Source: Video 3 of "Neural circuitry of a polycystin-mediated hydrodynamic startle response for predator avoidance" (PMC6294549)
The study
The authors work with nectochaete larvae (about 3 days old) of the marine annelid Platynereis dumerilii, which swim with cilia arranged in segmental bands. They disturb the water near the larvae with a vibrating filament, film the behaviour, and study the sensory cells and neural circuit involved.

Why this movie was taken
It belongs to the description of the tethered-larva set-up. A single larva is glued by the trunk to a glass-bottom dish with non-toxic glue, ideally leaving ciliary bands, head, parapodia and pygidium free. Fluorescent 1 µm beads in the sea water serve as flow tracers and appear as bright dots or streaks. The dark tungsten stimulation needle lies in front of the larva, and some drops of dried glue are visible. Single greyscale panel; scale bar 200 µm. No clock is printed, and the frame interval is not stated for this clip. Genotype is not stated (presumably wild type). The caption does not say whether the needle vibrates here.

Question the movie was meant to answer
How does the water move around a tethered larva, and does the pattern change during the recording?

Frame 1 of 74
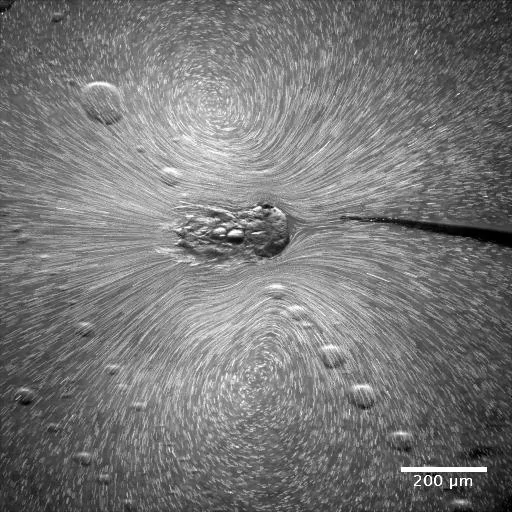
The locomotor system here is a three-day-old nectochaete's segmental ciliary bands. In this species, multiciliated cells of the head-trunk band (prototroch) and the trunk bands are known to beat water toward the tail, and motor neurons can arrest all the bands together. A free larva would swim forward, but this one is glued by the trunk, so its ciliary thrust goes into pumping water past the body. The needle tip sits about 130 µm in front of the rounded head, placed to deliver water vibrations to mechanosensory cells. In earlier work and this study's context, such disturbances can trigger a startle, with ciliary arrest and raised parapodia.

Now the cilia are almost certainly beating: bead tracks converge alongside the head, run close along both flanks, fan out behind the tail and curl into two recirculating vortices, each centred roughly 300 µm to the side of the body. The bristle-like chaetae appear to lie back along the trunk, so the larva looks to be in its swimming posture, not startled. The vortices are unequally placed along the body axis, probably because of the mounting, glue drops or uneven ciliary output. A single frame of streaks cannot give flow direction; head-to-tail is inferred from known beating. Nothing shows whether the needle is vibrating.

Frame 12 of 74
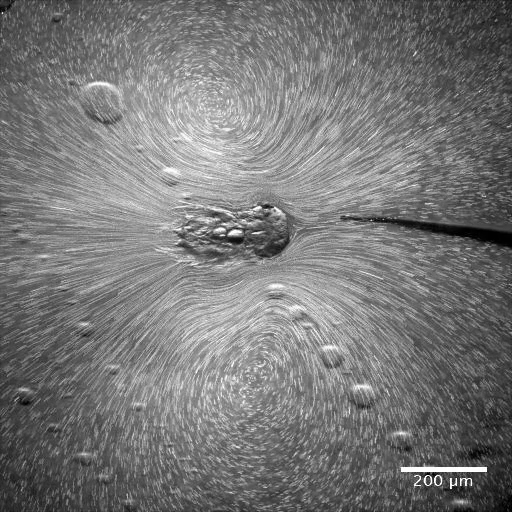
The larva keeps pumping water from head to tail, with no sign of ciliary arrest. The bead tracks now give the direction directly: their leading ends creep toward the head, along both flanks and away behind the tail, while water in the outer part of each vortex returns headward. With each new exposure beads advance about 7 µm behind the tail, 5 µm ahead of the head and only about 1 µm in the return flow, so the thrust is exerted at the body, where the ciliary bands lie. At this size, viscosity would damp the flow within roughly a tenth of a second once the cilia stopped pushing, so tracks that lengthen at every exposure mean the bands are driving the water. Each image overlays about 13 successive exposures and shares most of its tracks with its neighbours, so the unchanged look of the pattern is weaker evidence than this steady advance.

The head, trunk and backswept chaetae hold the same outline, so the muscles that raise the parapodia have probably not been recruited. The needle tip also stays put, but a small, fast vibration might not show here. The offset between the vortices persists, which fits fixed mounting geometry, nearby glue or a sustained difference between the two sides.

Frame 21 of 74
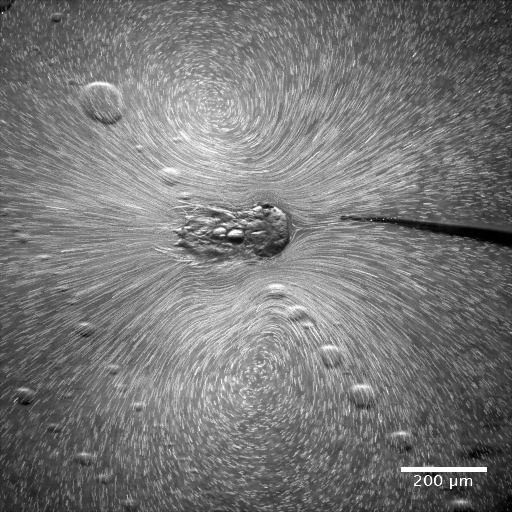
The larva did not visibly change its behaviour: its ciliary bands keep driving the same flow, with both vortices in place, bead streaks of similar length, and head, trunk and chaetae unmoved. Any slight differences in the streaks are no larger than those between neighbouring frames, so nothing points to a ciliary arrest, a change in beat or a startle.

The pattern just ahead of the head adds one point. Bead tracks there meet a small wedge and part around the two sides, as expected where incoming water stalls against the head and is then drawn along the flanks. The head surface therefore sits in a steady current of the larva's own making. Its mechanosensory cells probably ignore or adapt to this constant background and respond to faster disturbances, though this movie does not test that. The lack of response cannot be read as insensitivity, because it is unknown whether the needle is vibrating.

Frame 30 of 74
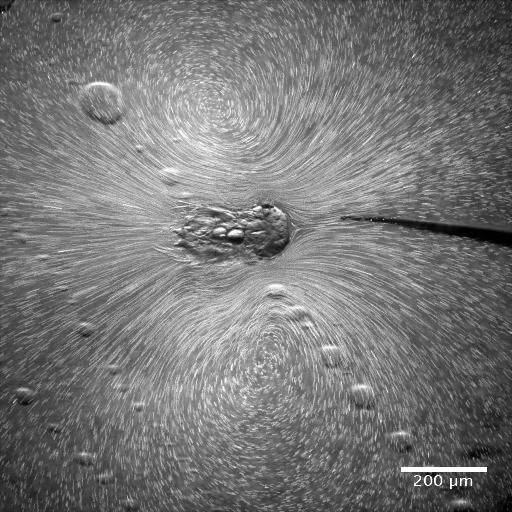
The ciliary bands go on pumping, but the flow they drive is beginning to change on the glue-drop side. There the vortex centre has moved about 25 µm toward the body and about 25 µm headward since the last note, while the opposite vortex keeps its place within about 5 µm. A one-sided shift points to a change in where or in which direction thrust is applied, not to a general slowing of the bands, which would weaken both vortices without moving either. Because older tracks remain overlaid in each image, the image cannot tell whether the shift was abrupt or gradual. The bead tracks still part in front of the head and the chaetae stay swept back, so this is not a startle.

The closed vortices also reflect the tether. A free swimmer's ciliary thrust is largely balanced by drag on its own body, whereas here the glue bears the thrust, leaving a net push on the water. Close to a glass floor, such a push is expected to return as recirculating flow on both sides. The pattern therefore probably differs from the flow around a free larva. Whether the needle is vibrating remains unknown.

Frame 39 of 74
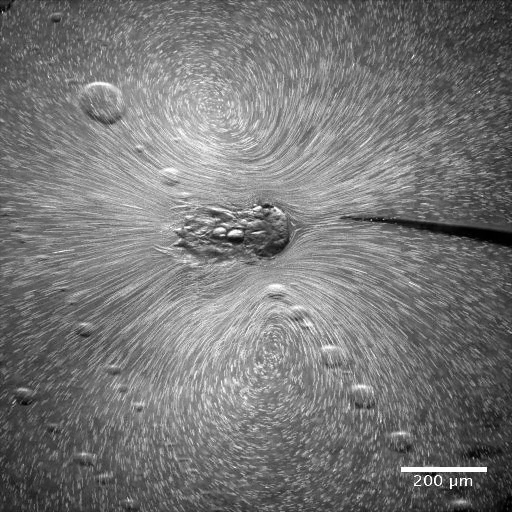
The larva has changed how it moves water while its ciliary bands keep beating. The glue-side vortex has become compact, and its centre now lies about 45–70 µm closer to the body than in the first image, with about 10 µm of that gained since the last note. The opposite vortex stays put. This is the first image whose overlaid tracks are almost all new, so the comparison with the opening frame is between independent bead tracks, and slow beads crossing focus are an unlikely explanation.

Two other signs agree. The point where incoming water parts on the head has edged about 10 µm away from the glue side, and beads behind the tail advance roughly a fifth more slowly than at the start, while those approaching the head keep their speed. Unchanged inflow argues against an arrest or a general drop in beat. The larva is more likely redirecting part of its thrust, by a local change in beat strength or angle or by a slight tilt that sends the tail jet out of the focal plane; beat itself is not resolved. Fixed glue and mounting can explain the lasting asymmetry between the vortices, but not a shift over time. The chaetae remain swept back.

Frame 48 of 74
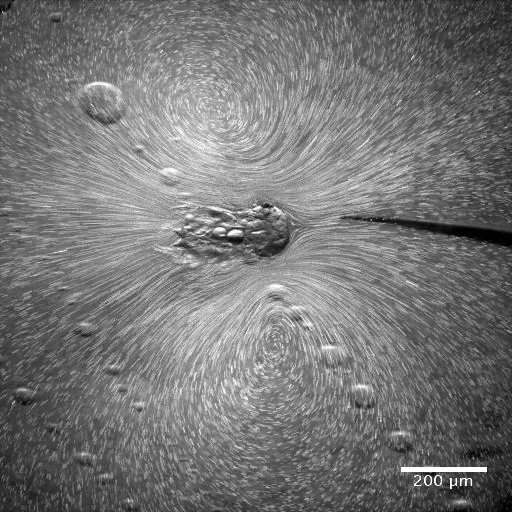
The ciliary bands keep pumping in the altered pattern, and the shift between the two sides is slowing down. The glue-side vortex has tightened into clear closed loops, but its centre has moved only about 5–10 µm further toward the body, and the opposite vortex changes by no more than that. Incoming water parts at the same point on the head as in the last note, still displaced away from the glue side. With the head, glue and needle unmoved, a lasting change in ciliary beat rate or angle on one side could explain these signs; a small tilt of the larva out of the focal plane could too.

A new sign appears in the body. At the rear of the trunk, on both flanks, the thin chaetae and the tissue at their base begin to look broader and brighter, as an overlaid image would show them if they had moved slightly; defocus could look similar. This becomes visible after most of the vortex shift, so it is probably not what started it. The chaetae still point tailward. Beads keep advancing along the flanks, so this is neither a coordinated ciliary arrest nor a startle.

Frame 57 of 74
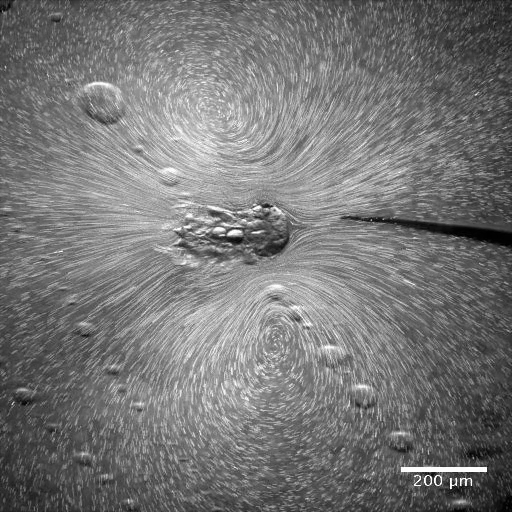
The larva's ciliary bands hold the new flow pattern over this interval. The glue-side vortex centre stays within about 5 µm of its last position, the opposite vortex keeps its place, and the incoming water parts at nearly the same point on the head. The earlier shift has therefore levelled off at a different balance of ciliary thrust.

The posterior flanks go on changing instead: the bundles of chaetae, sharp lines at first, are now broad and blurred at their base, most clearly on the glue side. The parapodia probably stirred slightly there, or the trunk left focus a little. The chaetae still point tailward, with no wide elevation and so no startle.

In other work on Platynereis larvae, cholinergic ciliomotor neurons stop all the bands together, even without a stimulus, and serotonergic neurons are active while the cilia beat (PMC5531833). The steady advance of beads along the flanks suggests that this larva is staying in its beating state, though neurons are not imaged and the unknown frame interval means the recording may simply be short compared with the usual gap between arrests.

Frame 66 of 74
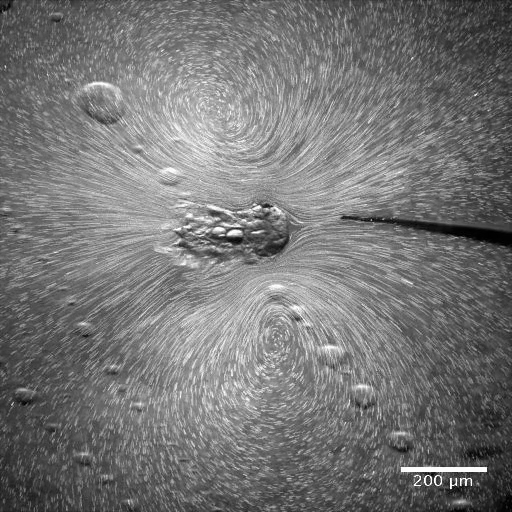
The ciliary bands keep both vortices turning, but the jet behind the tail is weakening. Both vortex centres hold their places within about 5 µm, and incoming water parts at nearly the same point on the head. The newest bead steps ahead of the head are as long as at the start, whereas those behind the tail have become clearly shorter. Water is thus still drawn in at the usual rate while less of it leaves straight behind in the focal plane. The larva is probably sending more of the outflow above or below that plane, or its rearmost bands push less; the bead tracks do not separate these.

The vortices report the summed thrust of many multiciliated cells, so a brief or weak change in a few of them would probably be averaged out. A coordinated arrest should instead halt beads ahead, beside and behind the body at once, which does not happen. The chaetae still point tailward, though their bases remain broadened at the rear, so there is no sign of a startle. The needle's activity is still unknown, so this says nothing about sensitivity to vibration.

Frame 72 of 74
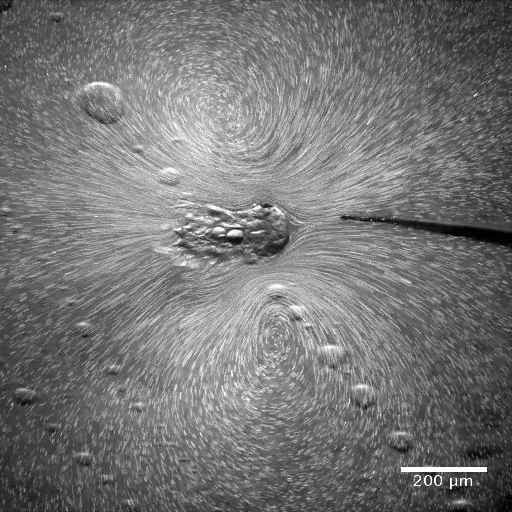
The ciliary bands pump to nearly the end of the recording without a visible arrest, and the larva stays in its swimming state. Both vortices keep their last positions within about 5 µm, and beads still advance along both flanks, although those behind the tail now move about a third more slowly, averaged over the image, than in the opening frame. The place where incoming water parts on the head lies about 15 µm further from the glue side than it did early on.

Across the frames, the tethered larva therefore maintains one paired, asymmetric flow but does not keep it fixed. The glue-side vortex ends about 70–80 µm nearer the body and 30–40 µm further headward, whereas the opposite one has shifted only about 15–20 µm headward and 10 µm inward. This probably reflects sustained beating of the multiciliated cells without effective arrest input from ciliomotor neurons, together with a modest redistribution of thrust, though neither cilia nor neurons are resolved. The chaetae still point tailward despite the broadened look of the posterior flanks, so no startle appears. With the needle's activity unknown, the flow serves as a baseline rather than a test of sensitivity to vibration.

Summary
In this species, multiciliated cells in segmental bands drive water tailward. Tethering the trunk turns their swimming thrust into pumping. The advance of bead tracks shows this directly: water approaches and parts at the head, runs along both flanks, leaves behind the tail and returns headward through two vortices. Beads move about 7 µm per new exposure behind the tail, 5 µm ahead of the head and 1 µm in the return flow. They advance at every exposure, so the bands were beating without a visible coordinated arrest, and no startle appeared.

Each image overlays about 13 exposures, so neighbouring frames share most tracks; only images about 39 frames apart are independent. The glue-side vortex held to about frame 21, then moved 70–80 µm toward the body and 30–40 µm headward by frame 72, tightening as it went. Its distance from the body axis fell from roughly 320 to 245 µm, mostly between frames 21 and 48. The opposite vortex shifted only about 15–20 µm headward and 10 µm inward. The parting point on the head moved about 15 µm away from the glue side. Flow behind the tail slowed by about a third while inflow ahead stayed nearly constant. The larva probably changed how its thrust is distributed or directed while continuing to pump.

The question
The movie answers this well for the layout: inflow at the head, tailward flow along both flanks, a jet behind the tail and two unequal vortices (frames 1–72). The pattern also changes: compare frames 1 and 21 with 39 and 72. The glue-side displacement far exceeds the locating error of about 10–20 µm; the opposite shift is near it. Because of the overlay, the change could have been quicker than it looks. No exposure shows a general halt, although an arrest shorter than one exposure step could be missed. If beads moved as fast as in the same study's clip with a printed clock, the whole recording lasts only about a second, so the absence of spontaneous arrests is not surprising. The cause remains open, because cilia are not resolved and the needle may or may not be vibrating.

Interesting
1. The ciliary bands may redistribute thrust while beating. Where viscosity dominates, changing all thrust equally should alter speed everywhere but barely move vortex centres. Here one vortex moved and the tail jet slowed while inflow held, so the location, direction or height of thrust probably changed. I am confident of the shift, but not of its cause; a tilt that lifts the jet out of the focal plane would look similar. High-speed imaging of each band with bead velocimetry at several heights, while tracking body tilt, would test this.

2. The two sides drift unequally, perhaps through partly separate left–right ciliary control, or through glue and floor effects. The wiring allows the former: ciliomotor neurons fall into left and right modules that target cilia mainly on one side (PMC5531833). Confidence in a neural cause here is low. Tests: repeat with larvae mounted in mirrored orientations without nearby glue, and image calcium in ciliomotor neurons.

3. Chaetae and tissue on both posterior flanks, most clearly the glue side, look broader and brighter from about frame 41 onward. Slight parapodial or trunk movement could do this without a startle and might contribute to the weaker tail jet. It becomes visible after most of the vortex shift, so it probably did not start that shift. Confidence is low, since focus could mimic it. Tests: image the flank at higher magnification, and relax the muscles while checking that cilia still beat.

